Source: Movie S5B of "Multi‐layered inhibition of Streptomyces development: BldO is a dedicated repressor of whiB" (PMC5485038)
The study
The authors use Streptomyces venezuelae, a filamentous bacterium that grows as branching hyphae and can form spores in liquid medium, to study bldO, a gene encoding a putative transcription factor. To see when and where bldO is transcribed, they made a reporter in which its promoter drives the yellow fluorescent protein YPet.

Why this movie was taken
It is the control for that reporter. Wild-type bacteria carry the empty vector, with ypet but no promoter, at the same chromosomal site. Spores were loaded into a microfluidic plate at 30°C with flowing nutrient broth and imaged with a 100x objective. This is the YFP channel only (250 ms exposure), single panel; the matching DIC movie is separate. One image per hour; the yellow clock gives hours:minutes after the first image, and usable frames run from 09:00 to 21:00. No scale bar.

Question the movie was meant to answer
How much yellow signal do cells show without a promoter driving ypet, and does it vary with time or place?

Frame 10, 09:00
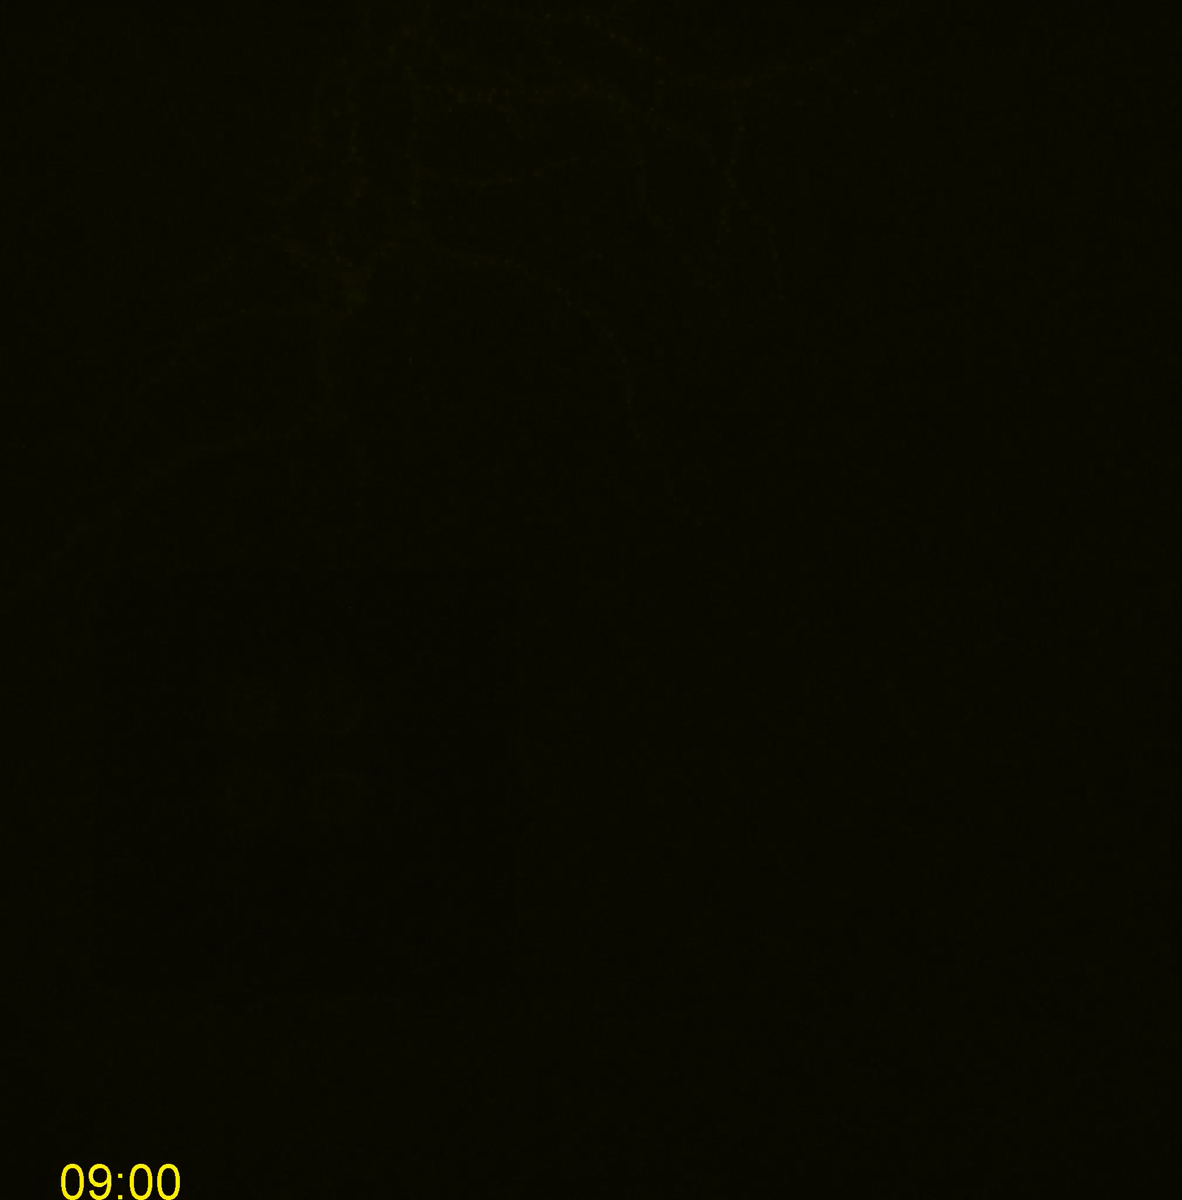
Streptomyces venezuelae grows as a mycelium: a spore germinates, and its hyphae lengthen at their tips and branch behind them into long multigenomic compartments separated by occasional cross-walls. In other work, a network of Bld regulators holds back the developmental genes during this vegetative phase; later, hyphae stop growing and divide synchronously into chains of spores. The parent study asks when bldO is transcribed within that programme, using YPet as the readout. Here ypet sits at the same chromosomal site without a promoter, so whatever the hyphae emit is the floor against which the bldO reporter must be judged.

At nine hours the colony is already a branched mycelium, with long, curving hyphae reaching from a tangle into unoccupied space, so germination and hours of tip growth are behind it. The hyphae are barely brighter than the empty medium, faintly dotted along their length, and slightly stronger only where filaments converge, probably because more cell material overlaps there. Wild-type S. venezuelae is known to give weak, spotty autofluorescence in the yellow channel, from a source not yet identified (PMC12282290), so much of this glow is probably natural. Slight read-through transcription into ypet could add to it; this channel cannot separate them. The signal is too weak to show cross-walls or any sign of sporulation.

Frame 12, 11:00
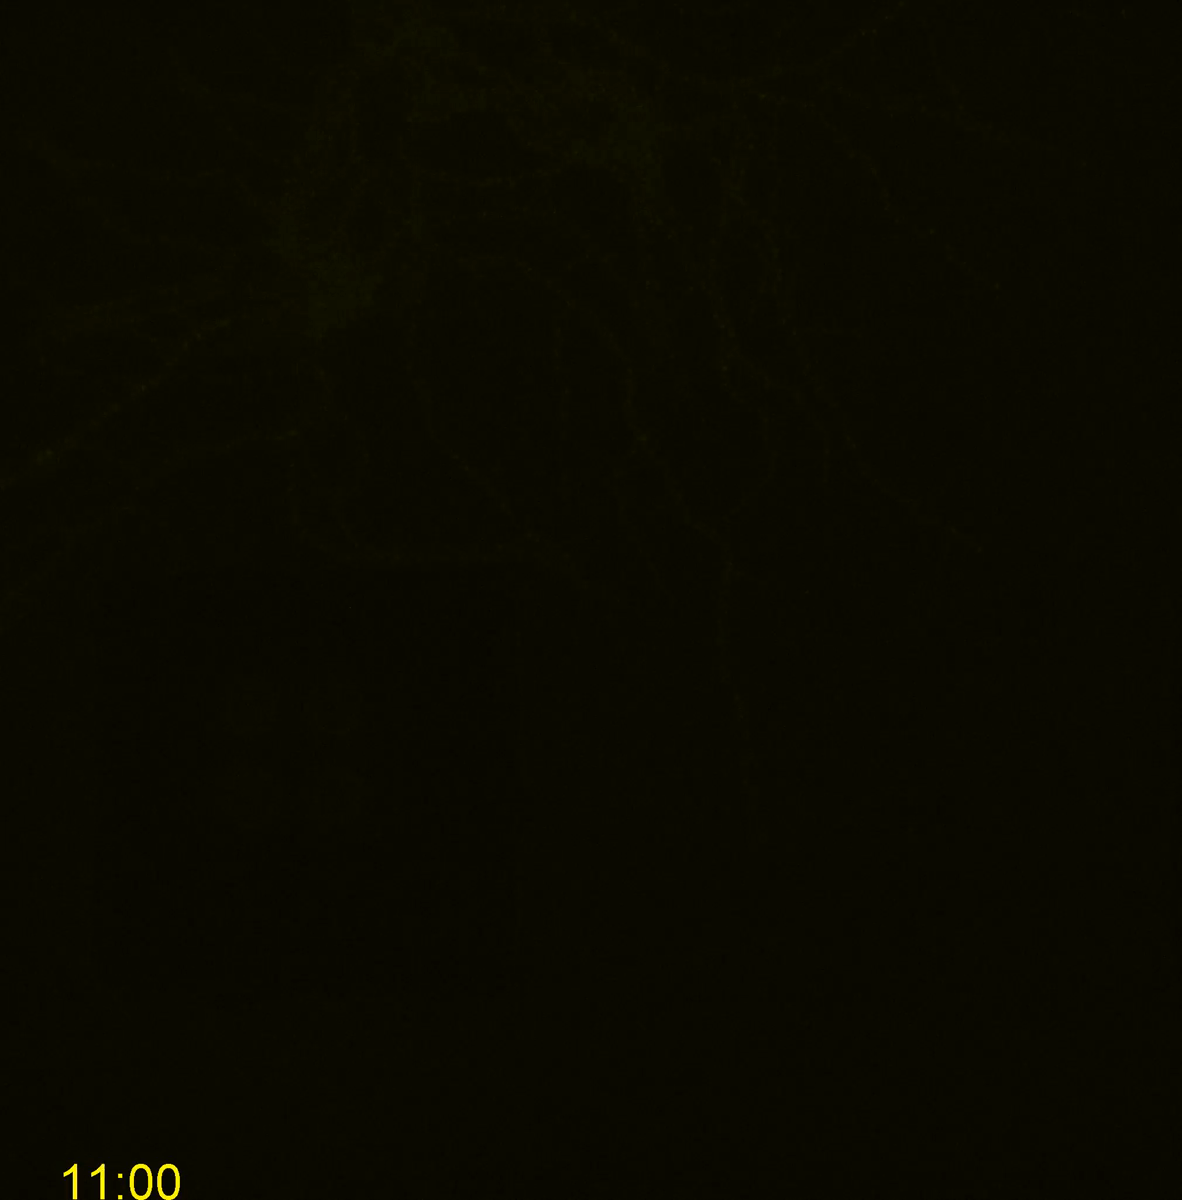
The colony is still in vegetative growth, adding biomass by lengthening its hyphae and branching. The long hypha leading away from the tangle gains roughly similar lengths in each of the two hours, as expected of steady tip growth, while many more filaments now fan out on both sides and fill gaps behind the front. In other Streptomyces work, DivIVA-based complexes at the tips direct wall synthesis, and new complexes along the side wall found branches, so growing points multiply as the mycelium expands.

The promoterless ypet still gives almost nothing: single hyphae, old and newly made, stay barely above the medium. Only the crowded centre has gained a hazy glow, probably summed autofluorescence from stacked, partly out-of-focus hyphae, though a small rise per cell cannot be excluded there. A few faint specks along the hyphae are too weak to interpret. So far, background follows how much mycelium is present, with no clear sign of a developmental switch.

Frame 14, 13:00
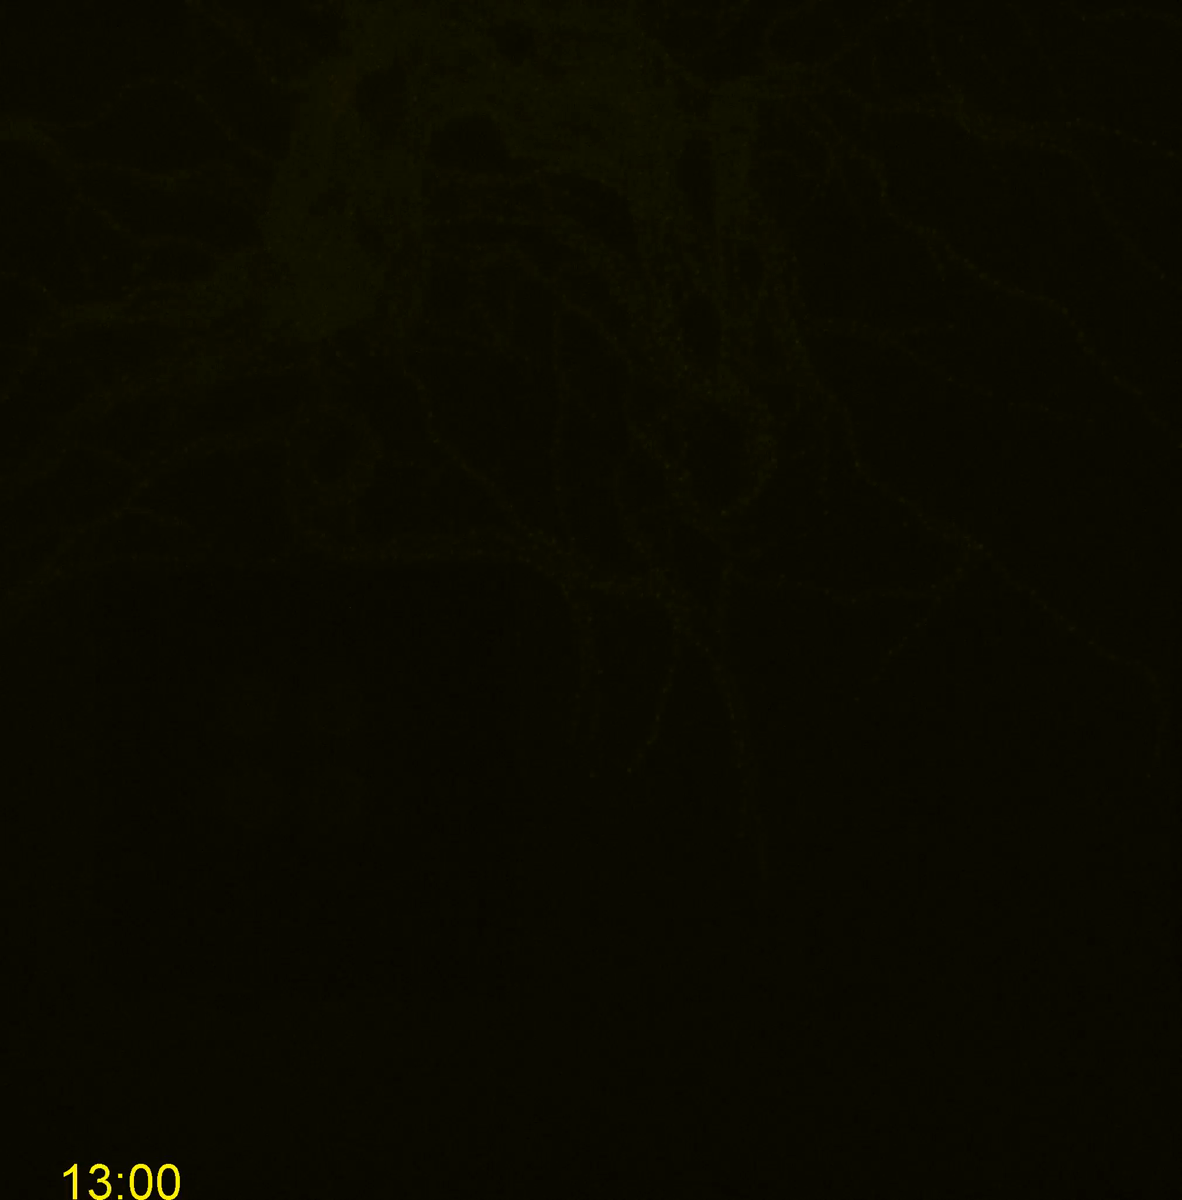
The colony is still mostly growing vegetatively, but its oldest part now begins to sporulate. The matched DIC movie of this field shows hyphae near the centre still smooth at 12:00 and, by 13:00, a few cut into short, rounded compartments, the start of spore chains. Elsewhere growing points multiply, so added mycelium both extends the margin and fills the interior. One outward hypha lengthens by similar amounts in each hour. The filament that diverges from it by 13:00, near where its tip lay at 11:00, is a lateral branch: DIC shows it at 12:00 as a short stub with a free tip. Other tips enter open medium below the tangle. The long leading hypha makes almost no advance in the second hour although its tip stays sharp in DIC, so that tip has paused.

In the centre, hyphae have packed into a nearly continuous mat with a few gaps, and its haze spreads and strengthens as they do. The first sporulating segments do not stand out from it, and single hyphae at the margin remain close to background, with specks in no consistent pattern. This favours summed autofluorescence over promoterless ypet switching on, although density, mycelial age and early development all rise together in the mat.

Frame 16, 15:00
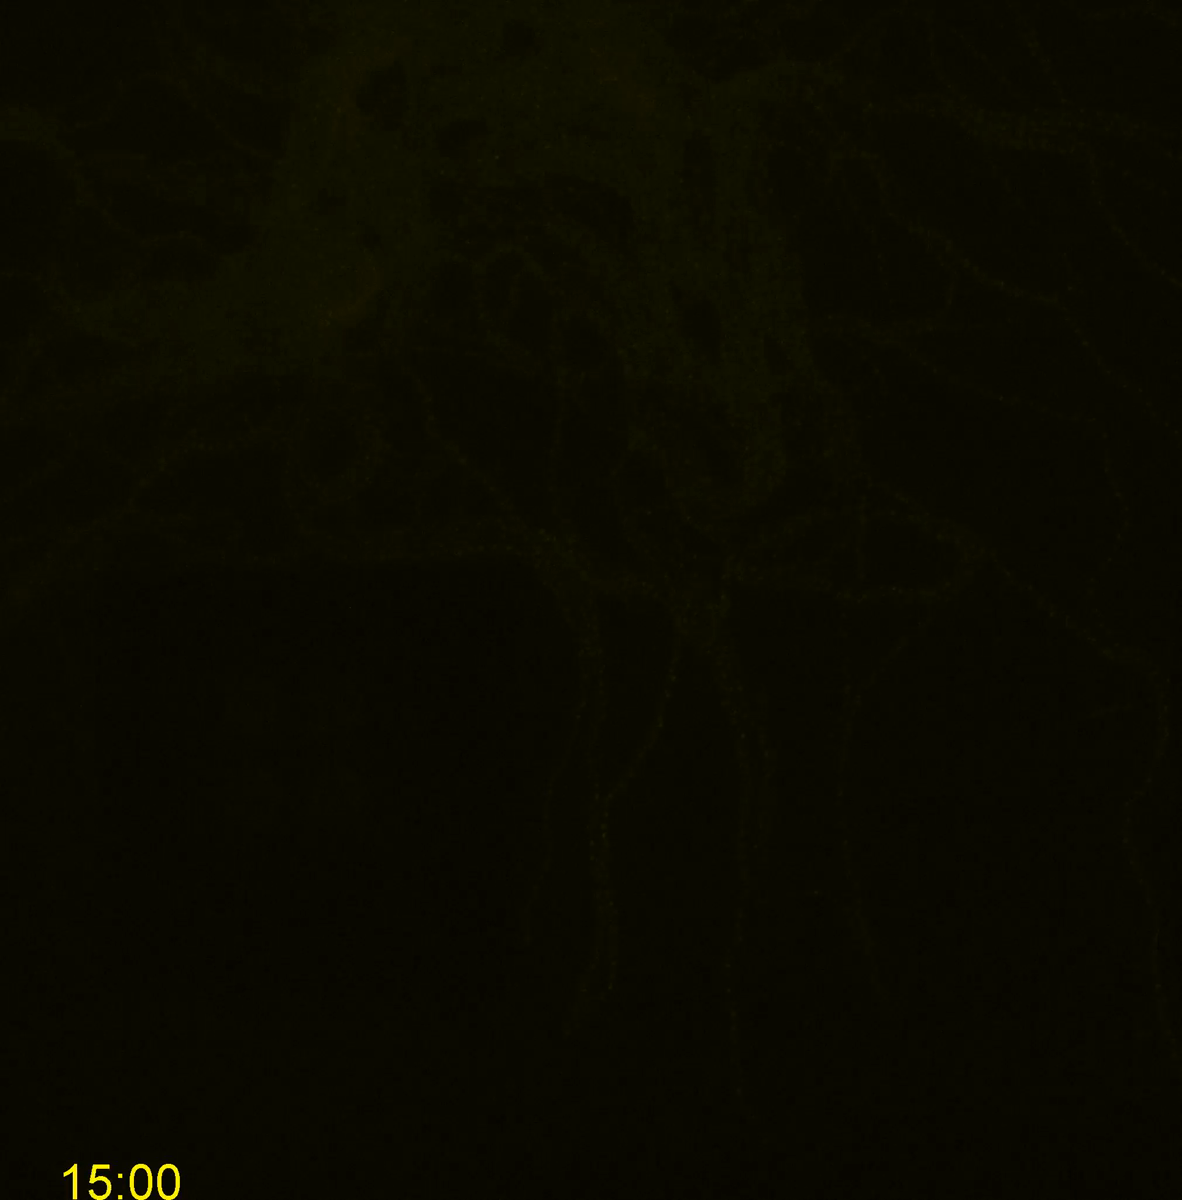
The colony now does two things at once: its margin keeps extending while its centre sporulates. DIC of the same field shows several central hyphae divided into rounded compartments by 14:00 and more of them by 15:00. Below the tangle, hyphae push well into open medium as a group of growing tips, the furthest advancing in both hours. The lateral branch from the outward hypha has turned and grown much longer. Along the leading track a hypha also passes the 13:00 limit. DIC shows a second hypha lying beside the paused leader, so either the leader resumed or its neighbour overtook it.

In the mat, hyphae keep filling space: one large gap has shrunk, and a looped bundle has thickened inward. The haze spreads with this crowding. By 15:00 a short curved streak stands out on the left of the mat, where DIC shows a whorl of bent hyphae and no spores; it may be stacked hyphae or a hypha with more natural fluorescence. Marginal hyphae, including segments already several hours old, stay barely above the medium, so age alone does not noticeably raise the promoterless signal there. The sporulating centre is no brighter than unsporulated parts of the mat, which argues that packing, not development, sets the haze.

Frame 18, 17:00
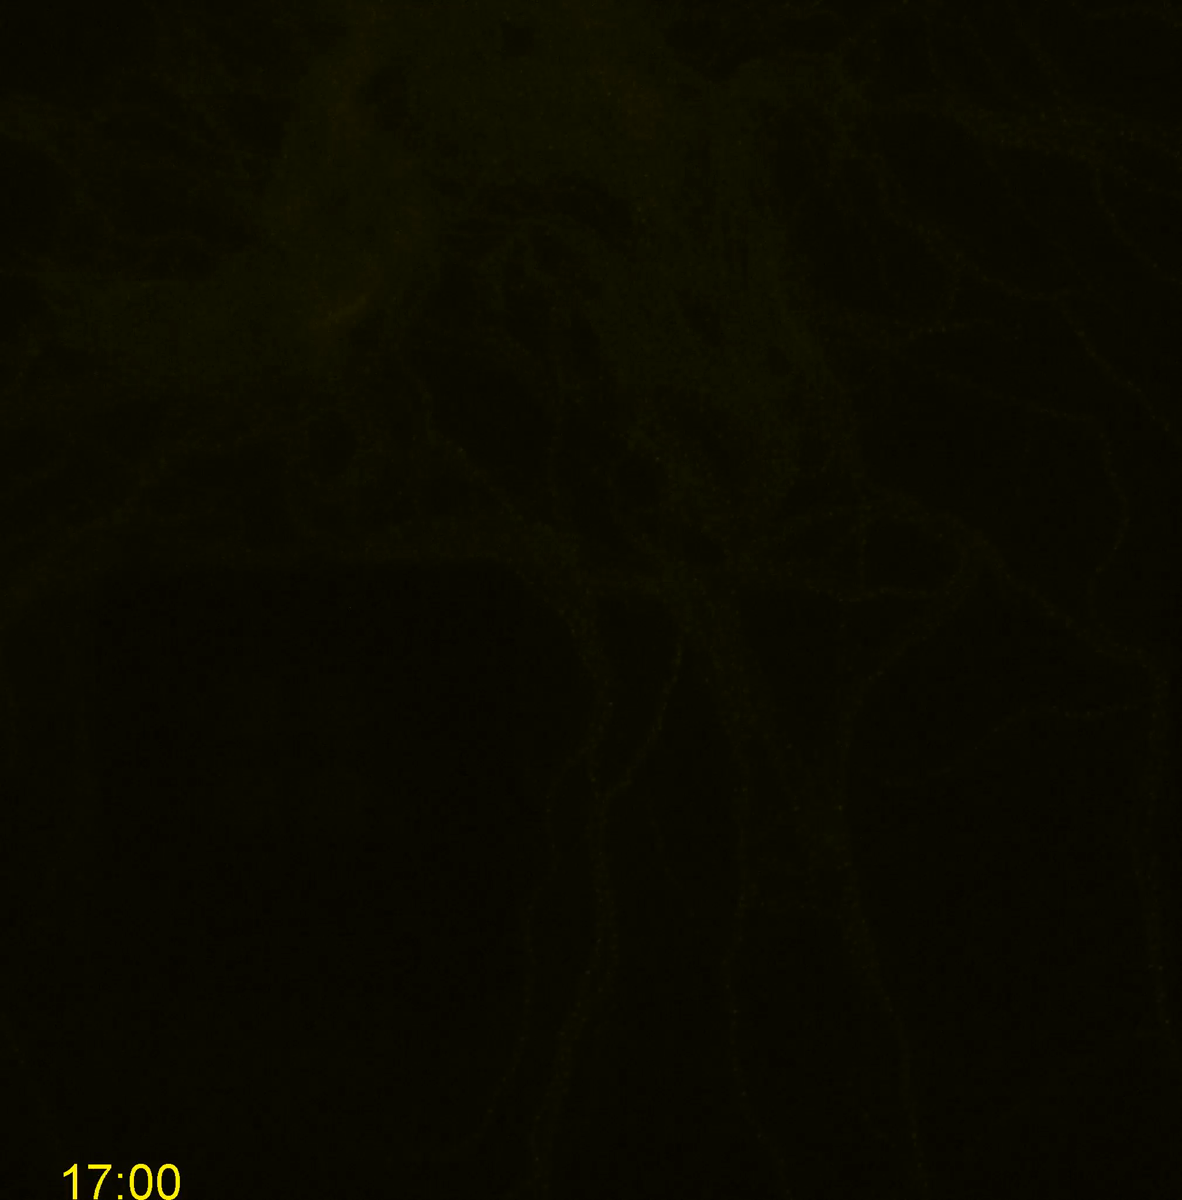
The colony keeps extending at its margin while sporulation spreads through its older part. DIC of the same field shows new spore chains beside the mat's large gap by 16:00 and another at the mat's outer flank by 17:00, with vegetative hyphae packed around them. Leading hyphae below the tangle extend in both hours, and by 17:00 several have run out of view. Newer filaments fan out from the same bundle, and some meet a neighbouring hypha and continue alongside it, thickening that track. A thin side filament projects inward from the outermost hypha; DIC shows it as a stub with a free end at 15:00, so it is a lateral branch growing back toward the colony. The margin bends around a sharp-edged empty area that DIC shows to be a solid square pillar of the chamber.

In the mat, small gaps fill and the looped bundle stays packed, while the largest open space persists. Its haze becomes smoother but barely brighter, and the curved streak remains. Marginal hyphae stay near background. Promoterless ypet therefore shows no detectable activation by 17 hours, even though some hyphae here have already become spores.

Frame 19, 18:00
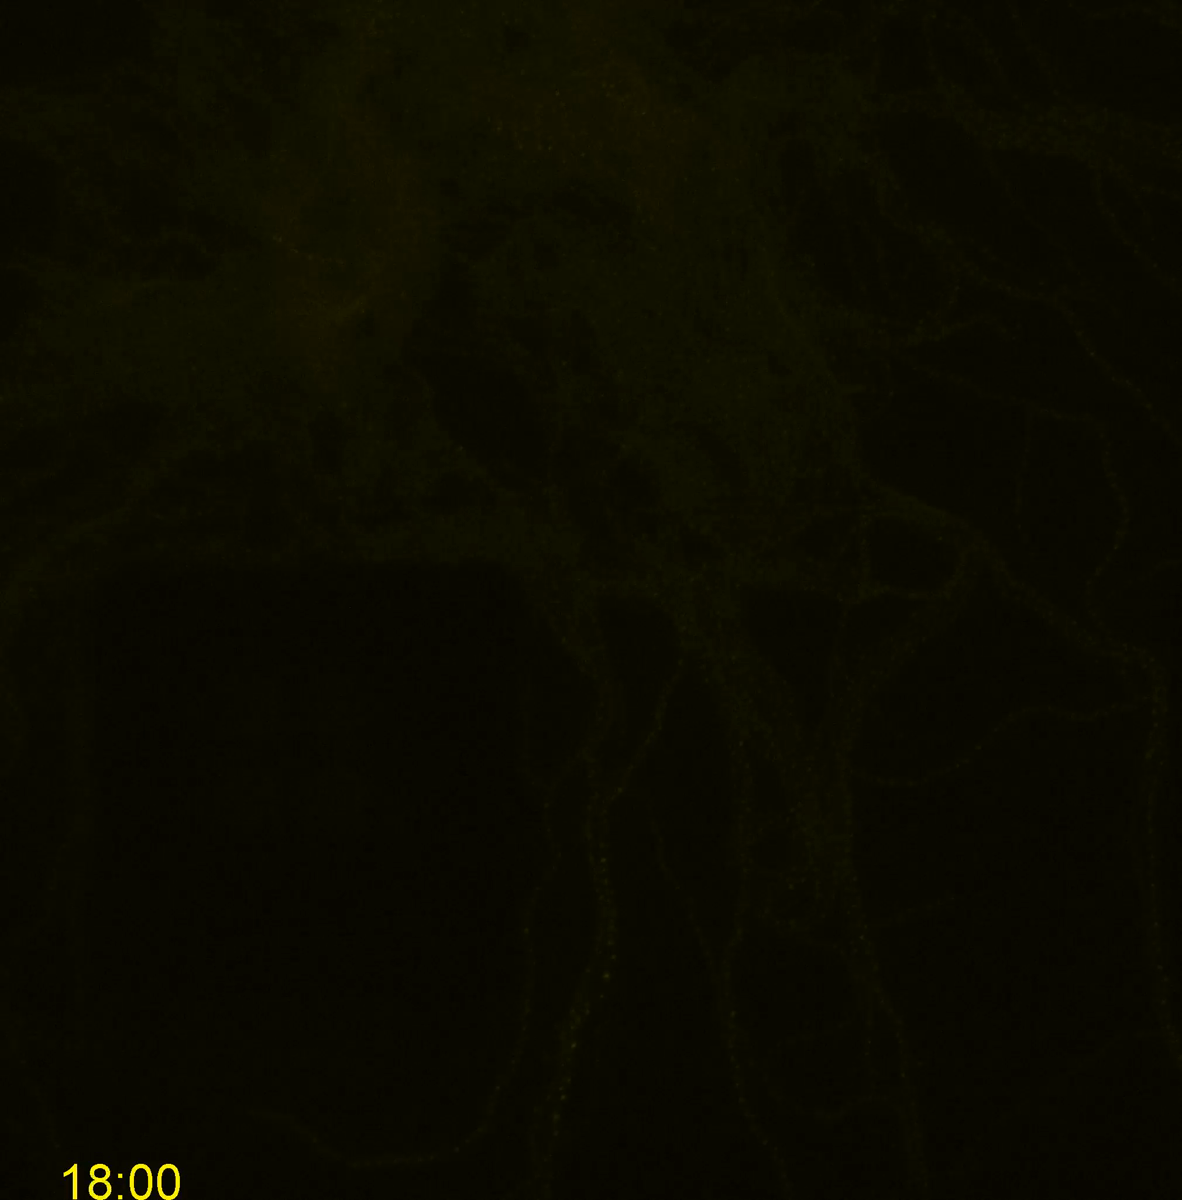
The colony is still adding vegetative hyphae at its margin while spore chains mature behind it; in DIC, rounded spores lie in several clusters in the mat and along one chain at its outer flank. Branching fills the spaces between leading hyphae. The side branch from the outermost hypha has now crossed to the descending bundle and joins the two tracks. Several short, faint filaments also bridge or leave the descending hyphae, probably as newer branches. Another hypha, having passed along the pillar's side, rounds its corner and heads across the open medium below, about ten hyphal widths or more from its lower edge. It is therefore free of the wall there, and contact cannot explain its course.

In the mat, hyphae fill smaller spaces and the largest gap is smaller and sharper. The haze makes its largest step since noon, a second bright streak appears in the unsporulated whorl, and one descending track shows a clear row of specks. Marginal hyphae look crisper in the same hour, so focus or image compression probably contributes. DIC shows smooth hyphae without spores along the speckled track, so the specks are not spores; they resemble the spotty natural fluorescence known in this species (PMC12282290). Other marginal hyphae remain near background, and promoterless ypet shows no general activation.

